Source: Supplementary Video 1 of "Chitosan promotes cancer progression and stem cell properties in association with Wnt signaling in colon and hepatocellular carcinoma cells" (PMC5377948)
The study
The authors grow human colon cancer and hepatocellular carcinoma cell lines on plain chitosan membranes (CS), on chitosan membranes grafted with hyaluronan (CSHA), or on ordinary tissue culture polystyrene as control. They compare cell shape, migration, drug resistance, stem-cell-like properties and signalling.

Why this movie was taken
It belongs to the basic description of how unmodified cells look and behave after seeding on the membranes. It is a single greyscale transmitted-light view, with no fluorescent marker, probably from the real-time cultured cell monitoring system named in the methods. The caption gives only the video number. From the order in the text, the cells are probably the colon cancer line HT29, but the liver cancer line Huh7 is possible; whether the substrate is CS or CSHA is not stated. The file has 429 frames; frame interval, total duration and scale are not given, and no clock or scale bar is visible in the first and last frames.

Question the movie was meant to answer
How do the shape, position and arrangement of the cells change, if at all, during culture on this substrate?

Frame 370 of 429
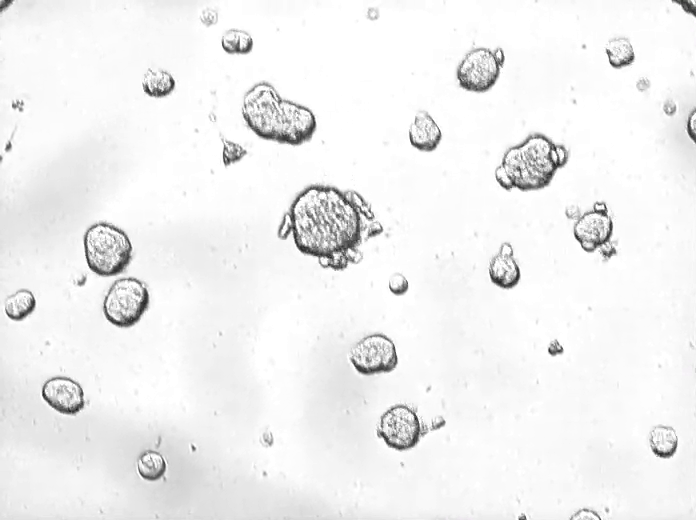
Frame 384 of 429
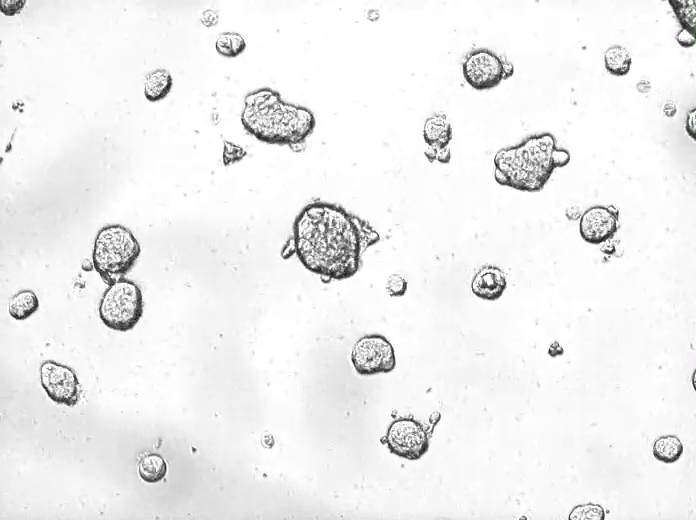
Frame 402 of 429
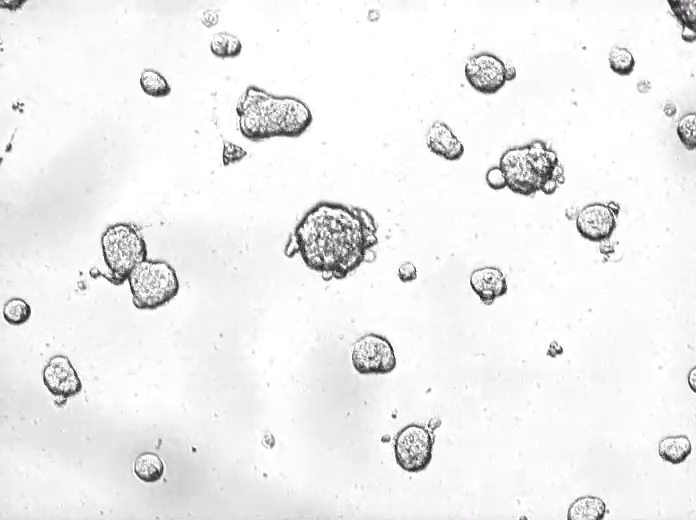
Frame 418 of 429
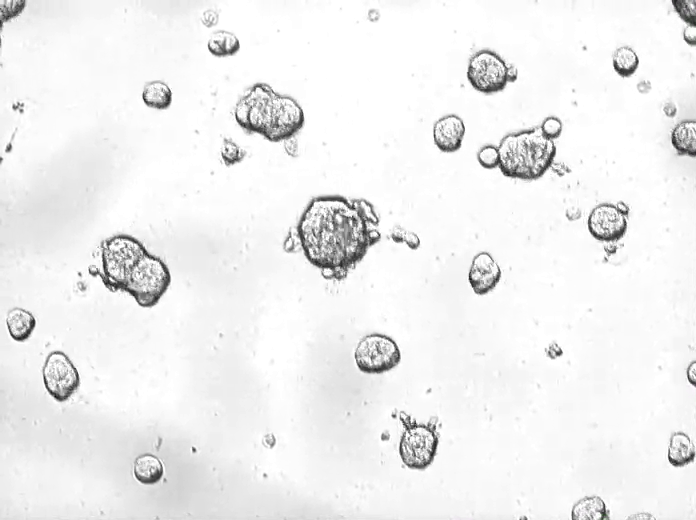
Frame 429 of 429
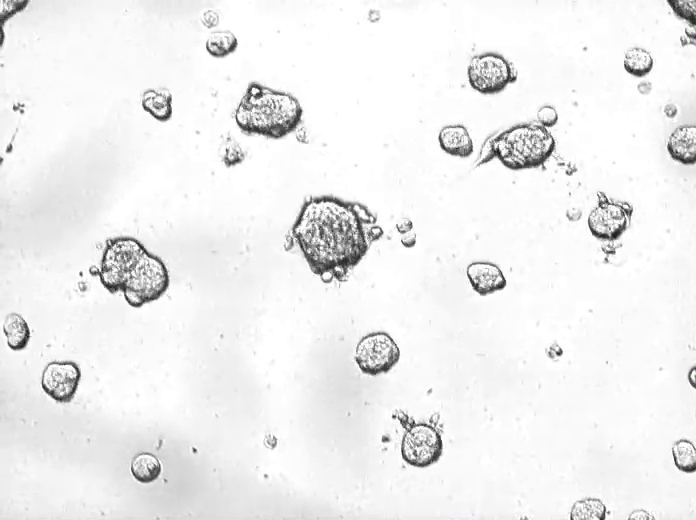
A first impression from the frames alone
A clear round end body converts into a pointed sheet. A clear sphere remains at this end through 402 to 418, looking like a large bleb or swollen cell, while a similar sphere sits at the opposite end. By 429 the first is replaced by a wedge tapering into a fine process lying on the membrane; the other stays round. This is the clearest late protrusion in the movie. A switch from bleb to lamella, delayed spreading on self-deposited matrix, or escape of a leader-like cell would each be informative. Rupture of a swollen cell, leaving a membrane sheet on retraction fibres, must be excluded. The movie ends before the outcome.

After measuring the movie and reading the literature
Round body on a spheroid becomes a wedge
In one clump of tumour cells near the end of the movie, a round, roughly cell-sized body at the edge changes over about an hour and a half into a pointed wedge with a thin thread; it is most likely a rounded cell flattening along its own clump, but the movie ends before this can be settled.

What could not be tested comes first: there is no viability dye, DNA or actin marker, no z information, and the movie ends during the event. What follows rests on one event.

The supplement identifies the clip as HT29 colon cancer cells on plain chitosan, 0 to 72 h; if evenly sampled, a frame is about ten minutes.

The reported change is real. A lobe at the left end of the right-hand cluster swells and rounds after 384 and is a smooth sphere from about 396 to 419. Its radius is 9-10 px, close to single cells at the start, about 21 px across in a sample of three. At 420-421 it gains texture and crumples, at 422-424 it is a lobe with a corner, at 425 an open triangle, and at 426-429 a wedge with a thread. That is one to one and a half hours, in steps, not a sudden burst.

Its direction is less clear. The outermost point reaches x 468 at 425 and is 471-473 afterwards. The sphere itself had ranged between 473 and 483, so the final gain is 1-2 px. By eye the wedge lies back along the cluster's flank while the thread stays, but the thread tip was measured in only two frames and the body is still elongating at 426-429. I favour a rounded cell spreading back onto its cluster, at about 0.5. Continued outgrowth, rupture, or a giant bleb each remain possible.

Of four spheres found by the detector, one became a wedge with a thread, two were no longer separate from a cluster later, and one had no resolved fate. The two absorbed ones show that round bodies can rejoin clusters here; neither shows the thread. The detector misses the sphere at the other end, which stays round. The Huh7 movie, with freely spreading cells, is not a matched control.

Mitotic exit or failed division might explain the rounding and the two-lobed frame, but this is untested. No evidence for self-deposited matrix or a leader cell was found.

The parts of the paper that I read, and the HT29 images in Figures 1, 7 and S7, describe spheroid formation only. The nearest paper that I opened, PMC5438690, follows cells at spheroid edges that fail to separate and end as one round cell. What remains as new is a single unlabelled example on chitosan, of modest interest.

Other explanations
1. A protrusion still growing from this cell, including a leader-like start (about 0.15). For: elongation rising over 426-429, thread pointing away from the cluster. Against: no gain after the 425 maximum (468 to 471-473).
2. Rupture or death of a swollen cell, leaving a sheet and thread (about 0.15). For: smooth swollen look, debris on the other side of the cluster, faint front at 425. Against: reshaping in steps, dark lower rim kept to 429. No dye, so not excluded.
3. A very large bleb on a cell within the cluster, changing to a sheet or being withdrawn (about 0.12). For: optically clear, swelled from a small lobe after 384. Against: about as wide as a whole single cell (three-cell reference); granular inside until about 396 (a check texture SD 29 at 396, 10-13 at 398-400).
4. Other or artefact (about 0.08): passive pulling as the cluster moves and its measured core falls from 2698 to 2430 px between 419 and 429 (approximate). Stage drift is too small: about 1.3 px at most at the one usable speck.
Separate question, cause of the rounding: mitosis, slippage or failed division (about 0.3, compatible with the best reading). For: two-lobed outline at 421. Against: about 4-6 h of rounding is long, and no plate or daughters were resolved. Untested.

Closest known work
Nearest opened: PMC5438690 (passages). At the edge of tumour spheroids a cell in anaphase moves, fails to separate and becomes one round cell. Same: surface cell of a spheroid, two-lobed look then one body. Differs: nuclear markers, other cell types, no wedge or thread.
PMC4696517 (opened, passages): MDCK cells round out of confinement, divide and daughters return. Same: rounding out and going back. Differs: micropillars, mitosis proven.
PMC8074759 (opened, passages): A549 aggregates use actin-rich fingers; suspended cells show large bleb-like structures. Differs: no sphere-to-wedge change on chitosan.
PMC12528690 (opened, passages): dying adherent cells retract and leave membrane on the substrate. Differs: here a round body becomes pointed, and death is untested.
PMC10690954 (opened, passages): whole spheres adhere and spread on plastic.
Abstract only, not opened: PMC4807848, PMC5363831.
What is left as new: one unlabelled example of a sphere-to-wedge-with-thread change on an HT29 cluster on chitosan; no new mechanism.

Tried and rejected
Segmentation against a late median background failed because the cluster is in the background. Threshold segmentation split the wedge from its rim (areas 162-407 px), so areas and reach are only indicative in both directions. Speck registration was unreliable in two of three patches. The loose sphere detector was swamped by ordinary cells and borders. Spheres at 92-142 were viewed every 3-6 frames, so identity is not continuous and they are not counted. The thread left by a cell pair at 78-96 shows that threads occur and then vanish, but there was no sphere. The one-frame spike at 135 and the smooth limb at the left edge at 90-112, partly out of view, were not counted. My first version said that the thread tip stays put and the wedge retreats; the numbers support this only weakly, so the claim and its probability were lowered.

